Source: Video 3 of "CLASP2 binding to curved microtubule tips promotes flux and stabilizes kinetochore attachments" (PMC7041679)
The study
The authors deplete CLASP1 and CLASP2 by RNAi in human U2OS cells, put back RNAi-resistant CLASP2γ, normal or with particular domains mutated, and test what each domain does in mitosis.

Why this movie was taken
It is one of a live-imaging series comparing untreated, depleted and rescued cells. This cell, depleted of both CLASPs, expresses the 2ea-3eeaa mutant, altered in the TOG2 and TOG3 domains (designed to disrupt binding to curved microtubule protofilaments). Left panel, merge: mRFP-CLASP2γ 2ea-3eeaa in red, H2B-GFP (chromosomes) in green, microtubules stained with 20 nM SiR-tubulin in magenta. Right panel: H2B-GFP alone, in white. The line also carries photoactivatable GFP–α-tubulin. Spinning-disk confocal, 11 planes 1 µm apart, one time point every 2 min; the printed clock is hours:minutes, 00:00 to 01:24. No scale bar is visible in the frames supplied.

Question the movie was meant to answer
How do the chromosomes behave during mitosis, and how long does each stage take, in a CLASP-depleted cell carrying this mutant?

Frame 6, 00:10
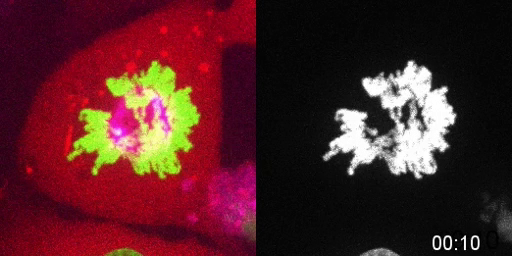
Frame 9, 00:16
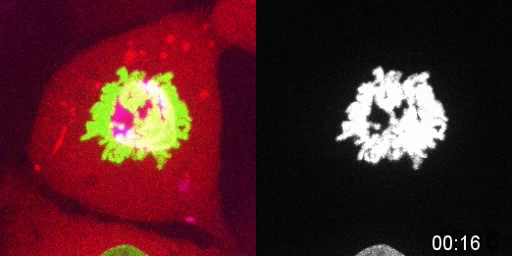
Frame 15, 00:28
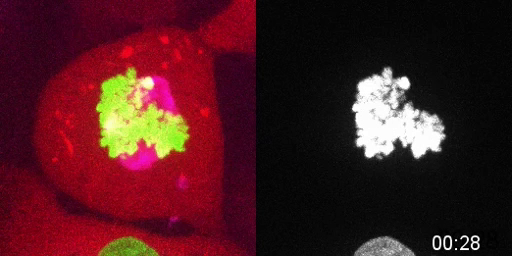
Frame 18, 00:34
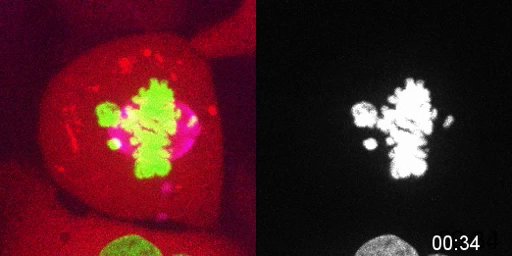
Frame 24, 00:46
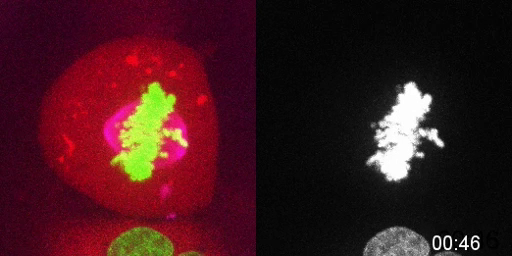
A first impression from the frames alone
A third tubulin-rich aster appears late in prometaphase and is absorbed into one pole, which seems to descend from the aster in the nuclear cleft. Seen: two foci are present until about 00:20. A third grows from 00:22-00:26, splits the chromosomes into a branched mass, and merges with a neighbouring pole by about 00:40. Following the foci by eye, the merging pole descends from the aster that sat in the nuclear cleft. Known: CLASPs have been linked to spindle-pole integrity, and merging of extra poles promotes merotely. Inference: one pole split under load or lost centriole engagement, or a hidden extra centrosome surfaced. If it recurs in this mutant, TOG2/TOG3 activity may limit force imbalance on poles as well as act at kinetochores.

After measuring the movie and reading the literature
A temporary third spindle pole forms, then merges
In one dividing human cell lacking normal CLASP proteins, the two-ended spindle gained a third pole in mid-assembly, drew its chromosomes into a three-armed star for about ten minutes, and went back to two ends before the chromosomes separated; why it did so cannot be told from this movie.

What cannot be tested comes first. There is one cell of this mutant, no centrosome marker and no z-stack, so neither the origin of the third pole nor a role for TOG2/TOG3 can be settled.

What is seen, in this one cell, is a temporary third pole. Two tubulin foci lie at the nucleus in prophase and become the first two poles. The cleft-side one moves down the flank to become the bottom pole. At 00:20 the left spindle edge is dim; at 00:22 a separate maximum is there, and by 00:26 it is compact, unsaturated and as bright as the bottom pole (175 against 177).

The chromosome channel agrees. The mass has three lobes in 6 of 6 frames from 00:26 to 00:36. Counting lobes is not specific, because the same count turns up in every other cell (24 of 120 frames). A stricter measure, a three-fold outline stronger than the two-fold one, holds in 5 of 6 of these frames and 1 of 120 elsewhere. The third focus lies well clear of the arms through 00:32; at 00:34-00:36 it overlaps one arm, so those frames do not help. The third focus and bottom pole close from 50 to 24 px by 00:40, the third arm disappears by 00:46, and anaphase is bipolar. The opposite pole also shows two rim spots, so the end of the merger is uncertain between 00:36 and 00:46.

The explanation is partly supported. Late appearance near a former pole site favours a pole that came apart, about even odds; the dark edge at 00:20 and the general fading of the spindle count against it. A hidden extra centrosome or a rotating broad pole remain possible. Six cells in five other movies show no clear third aster, including CLASP RNAi alone, which does not favour simple CLASP loss as the cause; two mutants are equivocal.

The paper names multipolarity as known background. Fig 5A shows this cell but skips the interval, and the other figures opened (2, 3, 4, 6, S3) do not count poles. The nearest paper opened describes the same sequence after CENP-W loss; pole merging followed by lagging chromosomes is in checks. The 2012 CLASP multipolarity paper could not be opened. What remains is one more example of a known kind. The later lagging chromosomes (legend) cannot be tied to the third pole from one cell.

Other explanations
(a) Hidden or stacked extra centrosome that surfaces and clusters, about 28%. For: common route in cancer cells (PMC2719800). Against: only two nuclear foci in frames 1-5, but a projection can hide a third. (b) Pole without centrioles, built from kinetochore fibres or chromatin, about 10%; cannot be separated here. (c) Rim of one broad bipolar pole seen during rotation, about 12%. For: both poles have bright rims later; CLASP-deficient spindles are rounded; the spindle rotates at frames 16-18; third focus and lobe overlap in frames 18-19. Against: 50 px spacing at 00:26, about twice the later rim spacing; three-fold chromosome shape in 5 of 6 frames against 1 of 120 elsewhere. (d) SiR-tubulin or light stress as contributor: not excluded; same dye in the six other cells, 0 of 6. (e) Saturation or bleed-through making the third focus: rejected.

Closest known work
Nearest opened: PMC4198083 (CENP-W depletion, HeLa): spindle starts bipolar, a new pole appears, tripolar arrangement with rolling, attributed to pole fragmentation and centriole splitting; same sequence, different protein, and it cites CENP-E forces disrupting centrosomes after CLASP loss. PMC2719800 (opened): multipolar prometaphase coalesces to bipolar, with merotely and lagging; there with extra centrosomes. PMC6687892 (opened): transient multipolar spindles from premature centriole disengagement, lagging 31% vs 5%. PMC5339885 (opened): Clasp2 knockdown gives multipolar spindles and extra centrosomes. PMC6073210 (opened): ADD1/TPX2 loss, centriole splitting. PMC3226445 (abstract only): Aurora-A loss fragments poles in U2OS. Logarinho et al. 2012 (Nat Cell Biol): not found in PMC, not opened; its title, read in reference lists, states that CLASPs prevent irreversible multipolarity by pole resistance to traction. What is left as new: one live example of a reversible third pole in a cell with the TOG2/TOG3-mutant CLASP2.

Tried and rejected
Automatic focus counting across movies: not discriminating, 3-5 peaks from rims and debris even in WT and RNAi cells. Angular tubulin profile: separate streak in the main movie, noisy in several controls, disagrees with tracking at frame 17. Counting three evenly spaced lobes: not specific (15 of 32 frames here, 24 of 120 in the other cells), so dropped in favour of harmonic amplitude. That test used a fixed threshold for the main movie and Otsu for the others, and lost three early RNAi frames (7, 8, 12). R-B subtraction cannot show CLASP2 at the pole because of clipping. Absence of third asters elsewhere rests mainly on viewing. My earlier wording that each pole lies clearly between two arms through frame 19 was too strong; it is clear only through frame 17.

